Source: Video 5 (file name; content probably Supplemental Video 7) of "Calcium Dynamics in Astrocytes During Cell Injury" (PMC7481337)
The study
The authors kill single cultured mouse astrocytes with a focused femtosecond laser (photolysis) and image calcium in the undamaged neighbours, including during phagocytosis of dead-cell debris.

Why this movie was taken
It probably belongs to the prolonged imaging of neighbours after one cell is killed. Primary astrocytes from GFAP-Cre Salsa6f mice express GCaMP6f (green, brighter when calcium rises) fused to tdTomato (red, calcium-insensitive reference). The single panel appears to be the green/red ratio in the "fire" colour table: black, blue and purple are low, orange to yellow high. Objective 40X. No clock, scale bar or target mark is seen in the supplied frames. Long recordings took fluorescence images about every 2 min; the interval here is not confirmed.

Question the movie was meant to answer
Does the calcium signal change within neighbouring astrocytes after a nearby cell is killed, and if so where, when and alongside what shape changes?

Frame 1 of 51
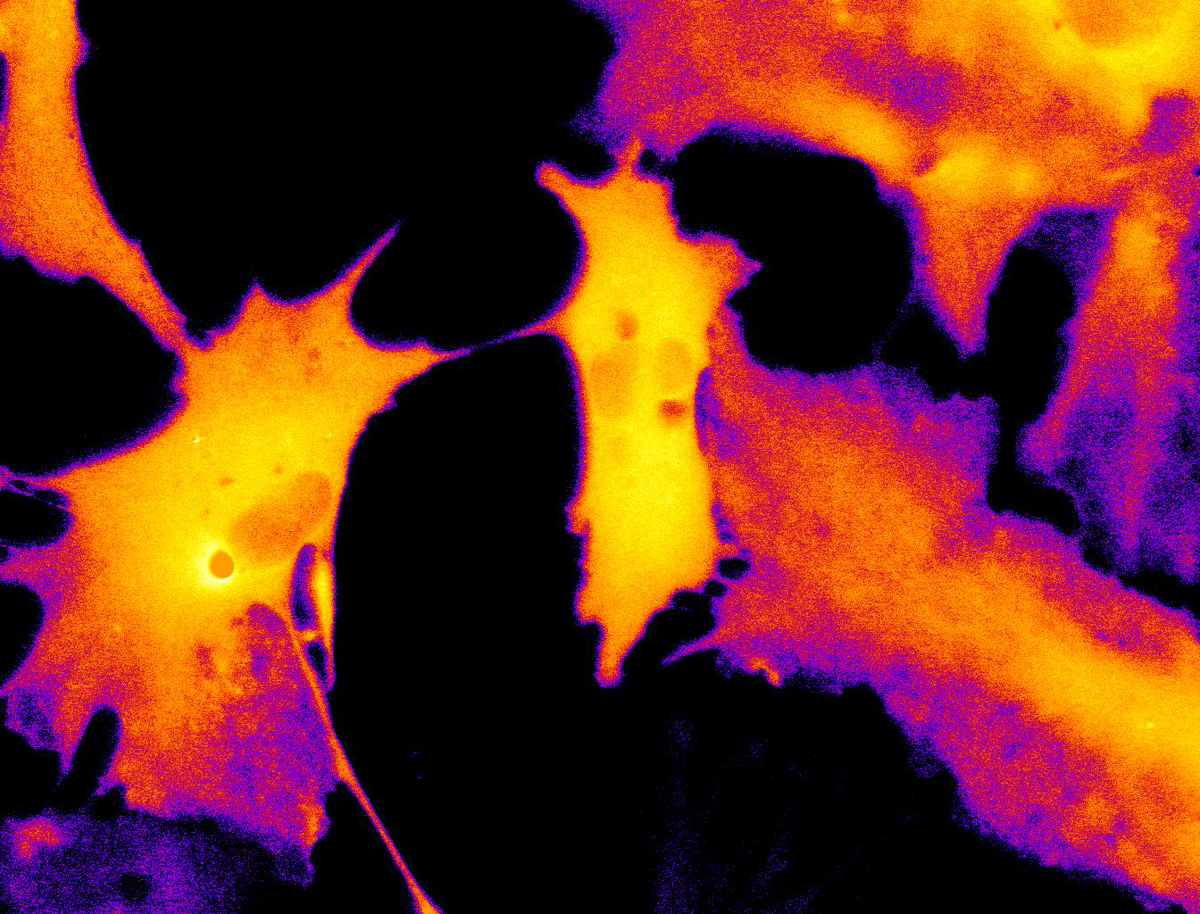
These are cultured astrocytes, spread flat and joined into a loose network by broad contacts and thin processes. Each carries Salsa6f, whose GCaMP6f half brightens when cytosolic calcium rises while tdTomato stays constant. Resting astrocytes are known to keep cytosolic calcium near 100 nM by pumping it into the ER and out of the cell. ATP from a damaged cell can act on purinergic receptors and trigger IP3-driven ER release, and gap junctions can pass signals between coupled cells. The experiment asks how neighbours respond when one astrocyte is killed by laser, including as they move toward or engulf debris.

The astrocytes here are intact and well attached, with concave edges pulled taut between adhesion points. The central cell has the highest, most even signal and touches a broad, dimmer astrocyte on one side; a thin process links it to the large cell on the other. Its two dim ovals are probably nuclei, since Salsa6f is largely kept out of the nucleus, and the smaller dark spots may be vacuoles. The large cell holds a round inclusion with a bright rim, possibly a vacuole or engulfed material. Signal falls in thin lamellae, so cell thickness may contribute if the ratio is imperfect. No dead cell is identifiable, so one frame cannot establish whether injury has occurred or calcium is elevated.

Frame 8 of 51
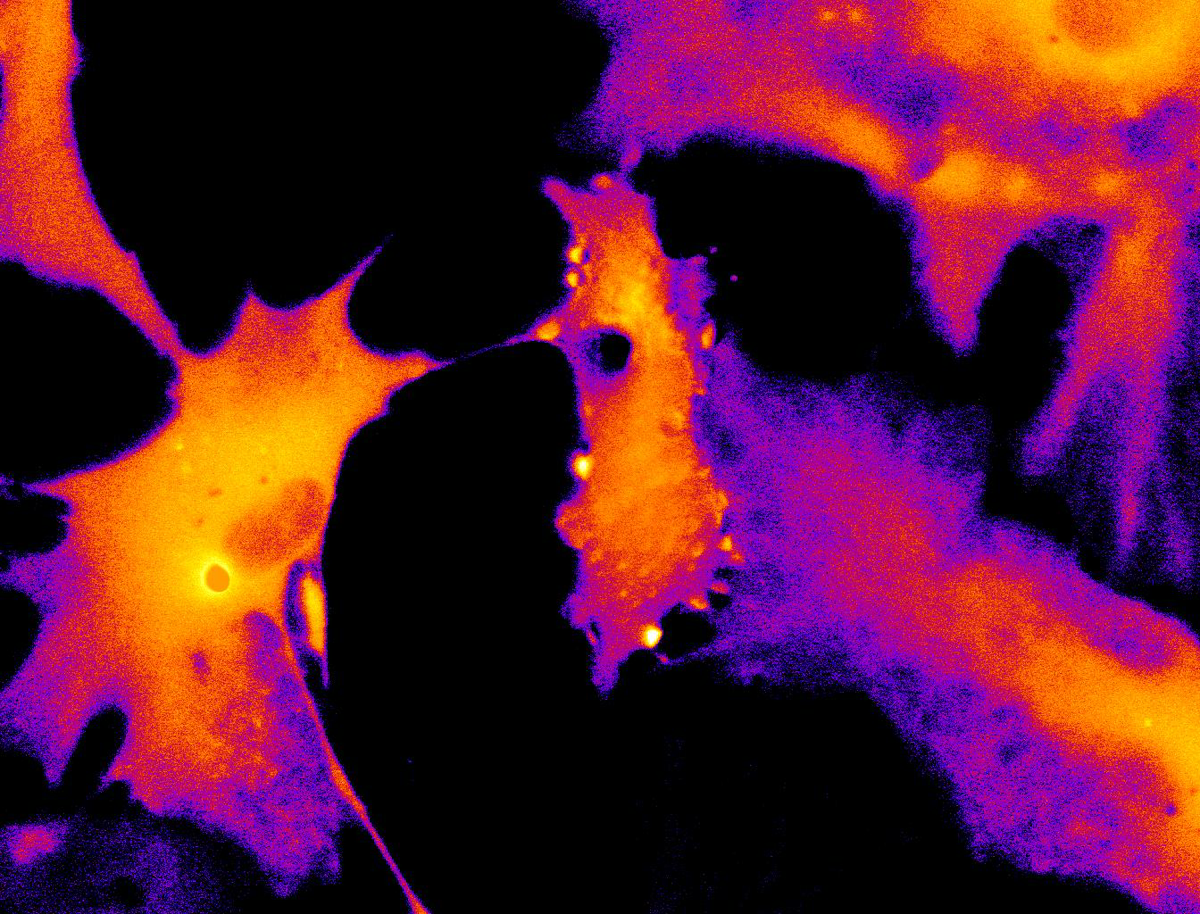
The central astrocyte has been fatally injured, most likely as the laser target, which makes the earlier frames a baseline. It stayed smooth and steady through frame 7. By frame 8 its signal has dropped, both nuclear outlines are gone, a dark round cavity sits near one former nucleus, and bright blebs stud its margin. Rupture probably let Salsa6f leak out while membrane detached from the actin cortex, pushing cytosol into blebs. Its side protrusion has withdrawn, leaving small fragments. Loss of reporter alone should not lower a true ratio, so the drop is not a clean calcium reading, and the bright blebs may be either thick or calcium-rich.

Every cell is somewhat dimmer and softer at frame 8, probably from focus, but the front of the touching broad astrocyte loses about 40%, far more than distant cells (about 7–15%). Lower calcium or thinning there could add to the focus effect. No neighbour shows a calcium rise. In related work on an astrocyte line, transients after a laser kill last about 13 s (PMC9364045), so one could have fallen between frames.

The large astrocyte's lamella on the side away from the target already shows shifting grainy patches in the baseline, so some ruffling precedes the kill.

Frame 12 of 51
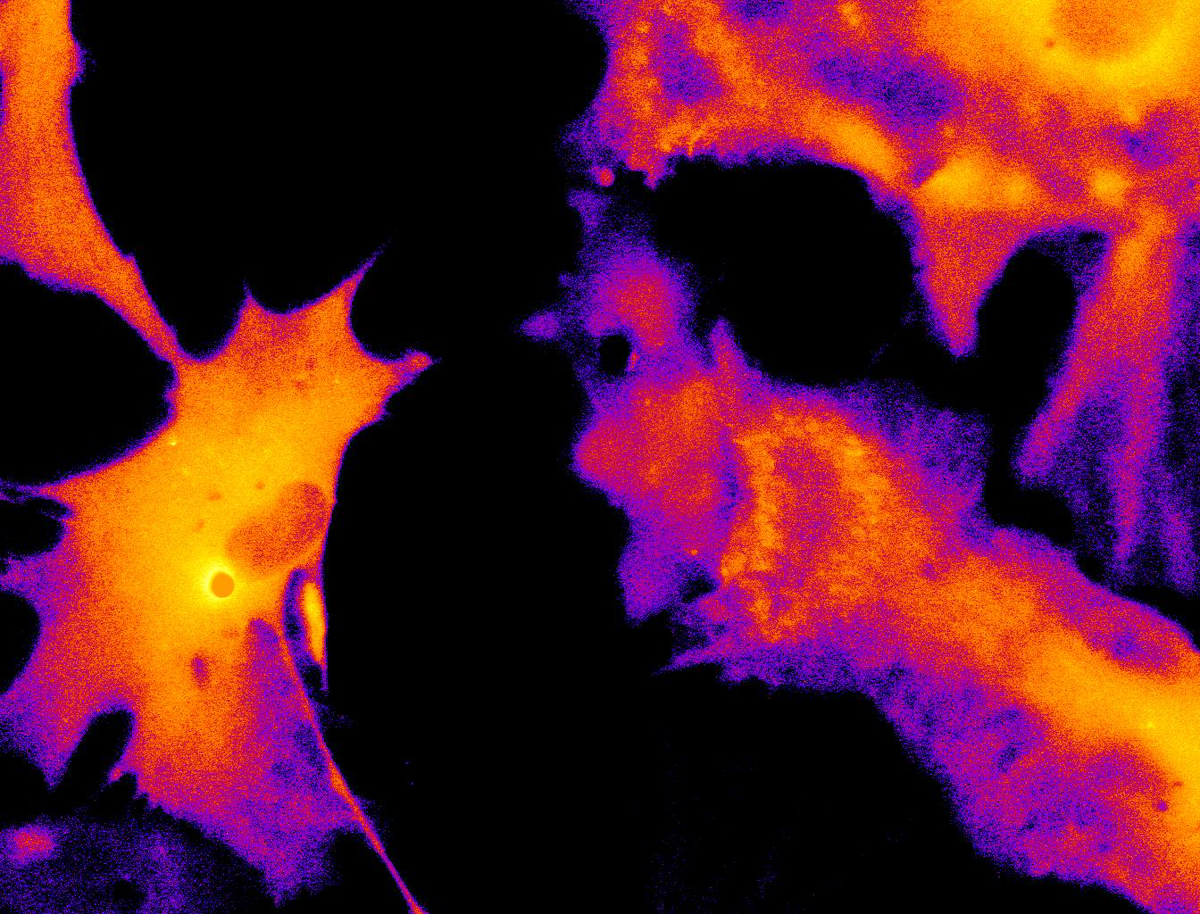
The surviving neighbours are now ruffling, and the largest changes face the dying astrocyte. The broad astrocyte recovers most of its dimmed front by frame 9 and all of it by frame 11, so that drop was reversible. Its front then turns grainy, and by frame 12 a bright band runs along the contact and curves almost completely around a dimmer centre, with a new spike at one corner. The upper astrocyte, which a short bridge had joined to the target, develops a similar band around a dim centre. This graded, local build-up over several frames looks unlike a cell-wide calcium wave. It could be sustained calcium near the contact, but actin-driven ruffling and thickening could also produce it if the ratio is imperfect. Engulfment itself is not visible.

The large astrocyte forms the first and smallest ring. Grainy patches on its lamella away from the corpse gather around a dim centre at frame 9, shrink to two bright beads at frame 10 and are gone by frame 11. Ruffling is therefore not confined to cells touching the corpse, and because this lamella was patchy before the kill, the ring may be spontaneous.

The dying cell loses most of its blebs by frame 9, then fades and shrinks, consistent with continuing reporter leakage. Its thin link to the large astrocyte breaks, leaving a blunt tip.

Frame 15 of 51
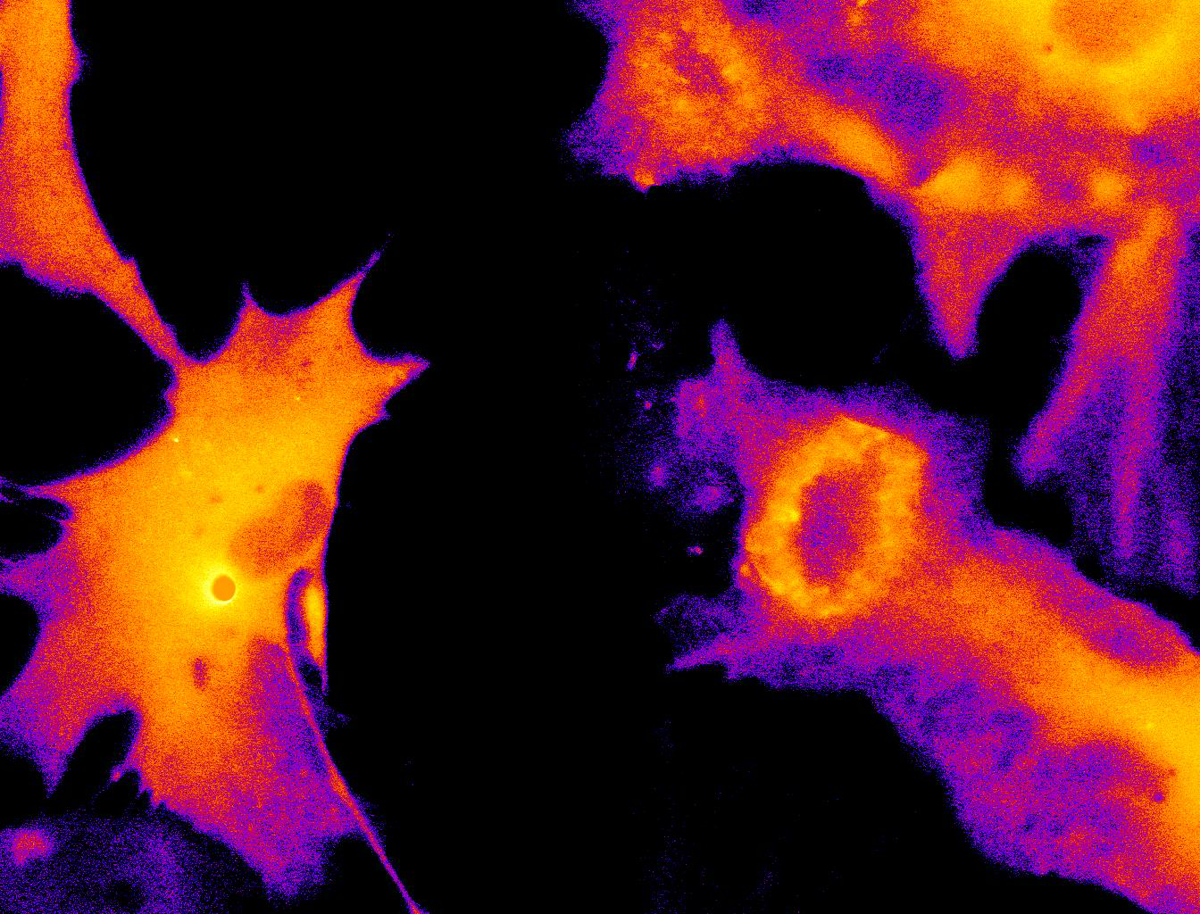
The two astrocytes beside the corpse are probably forming circular dorsal ruffles, actin-driven membrane folds on the upper surface. In the broad astrocyte, the graded band joins into a continuous ring by frame 13, and by frame 15 it is sharp-edged. The upper astrocyte's ring is clearest at frames 13–14, and its centre is filling in by frame 15, as if closing. In other cells such ruffles last minutes and close inward, often driving macropinocytosis.

Free calcium should diffuse away rather than hold such crisp borders, so folded, thicker cytoplasm probably supplies much of the signal. In another recording from this study, whose display appears to keep ratio separate from brightness, ruffle knots beside a kill are roughly twice as bright as nearby cytoplasm at nearly the same ratio. A sustained local calcium rise could still coexist here.

The corpse fades to specks where it lay, fitting continued reporter loss. The main ring encloses the neighbour's own front, which weakens the idea that it is a phagocytic cup around the corpse. The large astrocyte forms no new ring in these frames, so the strongest ruffling is now beside the injury.

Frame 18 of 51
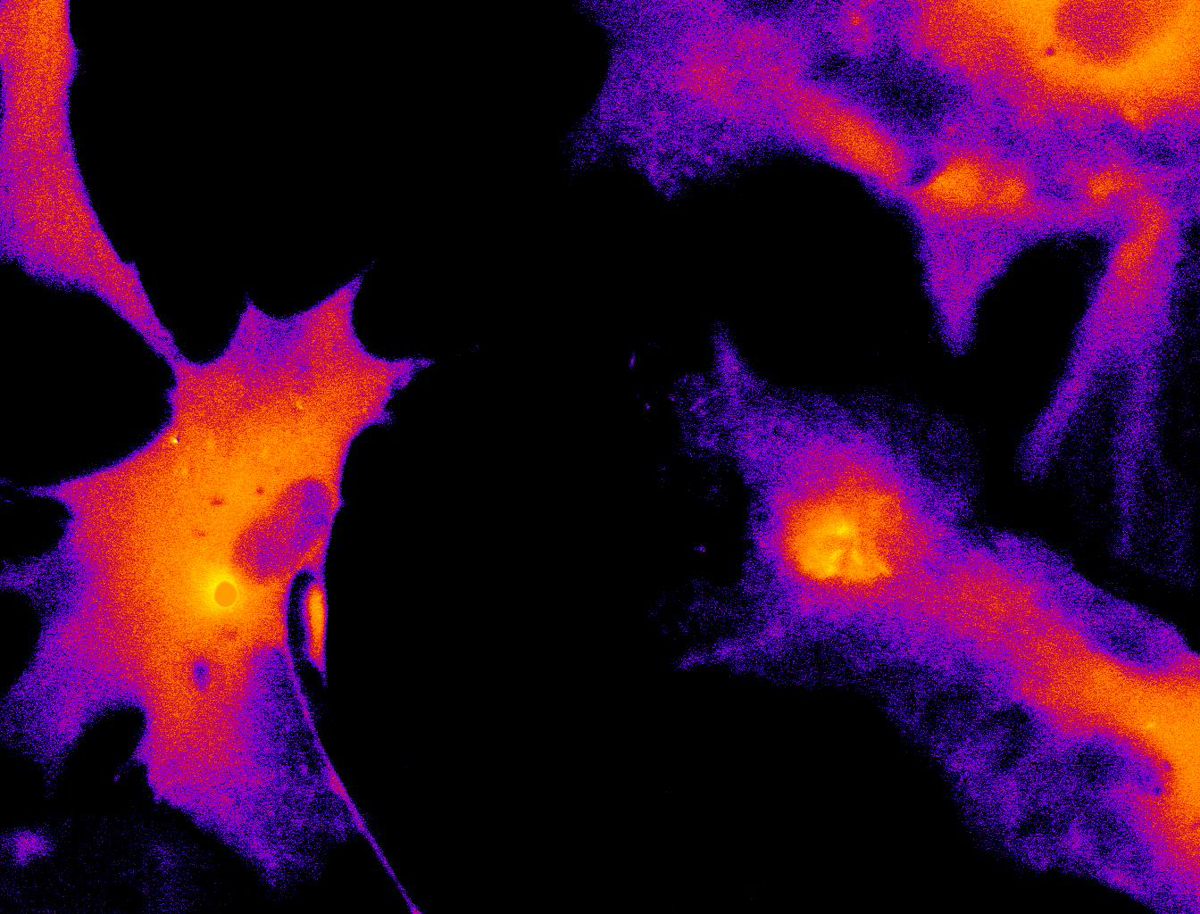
The ruffle in the broad astrocyte is closing, which strengthens the circular dorsal ruffle reading. Its outer and inner borders draw inward together through frames 16 and 17, and by frame 18 the dim centre is gone, leaving a compact patch with radial creases, as if membrane folds had gathered at one point. In other cells, Rac and PI3K signalling drive Arp2/3-dependent actin assembly in such rings, and closure can internalise membrane and fluid. Here no new macropinosome is visible, so uptake remains a guess. The upper astrocyte finishes sooner: its ring fills by frame 16 and loses its distinct outline by frame 17.

A calcium signal moving inward with the actin cannot be excluded, but the creases favour folded, thicker cytoplasm. By frame 18 every cell dims, including those far from the injury; a focus or exposure change is likelier than a shared calcium fall. The corpse leaves only faint specks, with no visible engulfment.

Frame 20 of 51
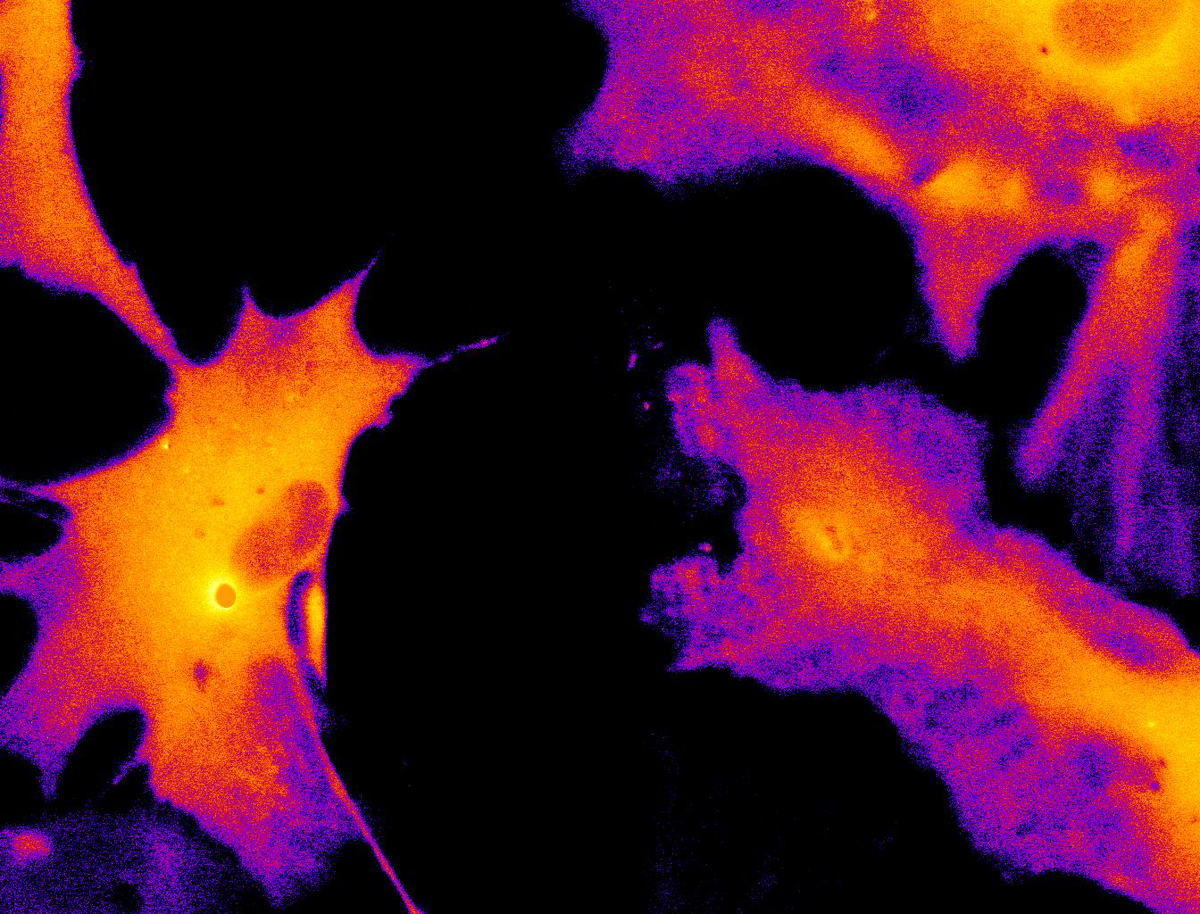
The broad astrocyte is dismantling its dorsal ruffle, as expected once the actin in a closed ring disassembles. The compact, creased patch loses its sharp border by frame 19 and blends into the surrounding cytoplasm. A tiny dark spot appears in it at frame 19, and by frame 20 only a small bright knot remains, holding one or two such spots. These are probably fluid-filled macropinosomes, which would exclude cytosolic Salsa6f, so the case for uptake is stronger than at frame 18. Small gaps between leftover folds could look the same, and there is no fluid tracer.

The large astrocyte begins to regrow its severed process: by frame 19 a thin, beaded strand extends from the blunt tip roughly along the line of the broken link. Actin-driven protrusion along leftover adhesive material is plausible, but nothing here reports the guide.

The broad astrocyte's edge is active too. Two lobes facing the corpse site develop a bright, folded texture, and the lower one reaches slightly farther into the gap, consistent with lamellipodial ruffling. A few specks of debris lie nearby, but none is visibly engulfed.

Every cell brightens together, reversing the frame 18 dimming. Focus or exposure recovery fits best, and it exaggerates the lobes' apparent growth.

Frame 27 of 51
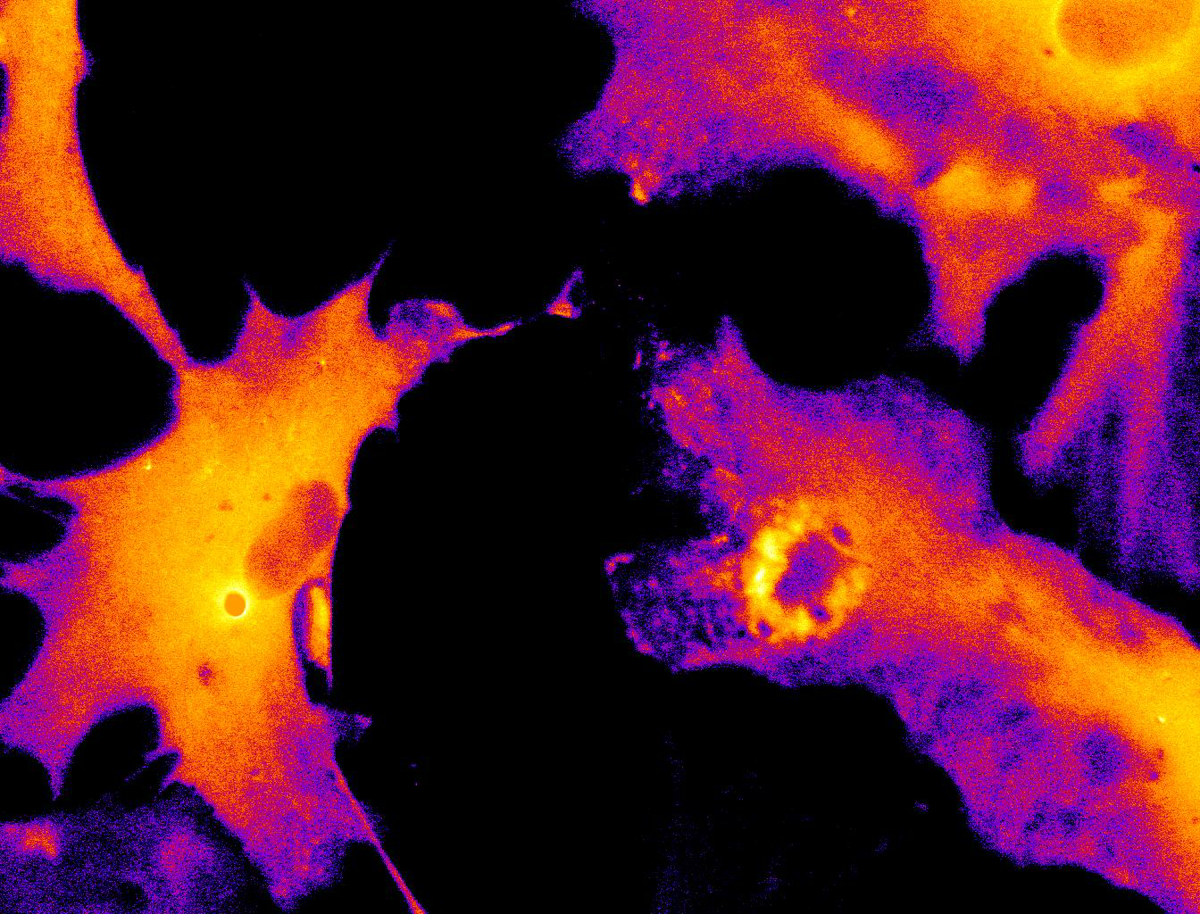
The broad astrocyte is starting a second round of dorsal ruffling while its leading edge spreads into the space the dead cell left. Where the first ruffle closed, the tiny dark spots give way by frame 21 to one rounder spot that stays in place and widens slightly through frame 27. This strengthens the macropinosome reading, since small vesicles commonly fuse; in another recording from this study a similar round vacuole is left where a ruffle knot beside a kill collapses. By frame 25 a new arc appears between this vacuole and the lower lobe. It becomes a ring by frame 26 and looks brighter and beaded around a dim centre at frame 27, partly because that frame is in sharper focus. It has not closed, and no debris is visible inside.

The lower lobe advances and dims behind a brighter rim, like a flattening lamellipodium. This suggests that thickness shapes the signal, though locally raised calcium in the ring remains possible.

The large astrocyte keeps extending its process toward the corpse site; the tip fans out and a ruffle grows at its base. The upper astrocyte also pushes a bright, folded rim into the gap from frame 23. All three neighbours are now active at this space; guidance by released ATP or newly freed space is plausible but untested.

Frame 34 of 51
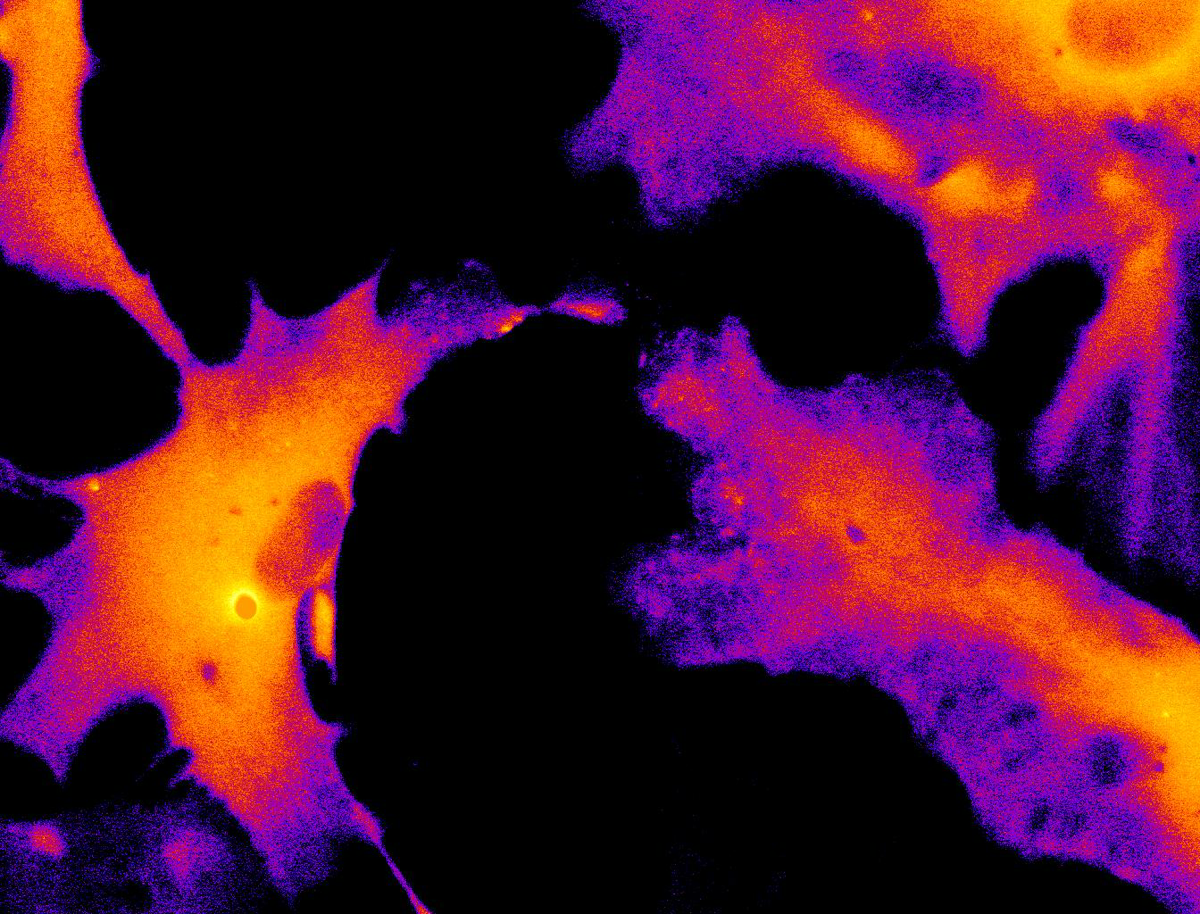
The broad astrocyte finishes its second dorsal ruffle, so ruffling here is a repeated, transient cycle. The ring narrows and fades through frames 28 and 29 and is gone by frame 30, sooner than the first and without leaving a bright knot. The vacuole beside it persists with little change in size through frame 34. Closure may have fed it fluid, but no new vacuole persists. Frame 27 was in unusually sharp focus, so the step down at frame 28 exaggerates the ring's fading but not its narrowing.

Surviving cells continue converging on the corpse site. The large astrocyte's process advances, its tip alternating between a thin fan and a compact, brighter form. Repeated spreading and folding fits this better than a clear calcium trend, though brief local calcium rises are possible. The upper astrocyte spreads a rounded lobe into the gap, reaching farthest around frames 29–31. The broad cell's lobe tips barely advance, while cytoplasm thickens between them. Fewer debris specks remain; uptake, detachment or fading could explain this, and engulfment is not visible.

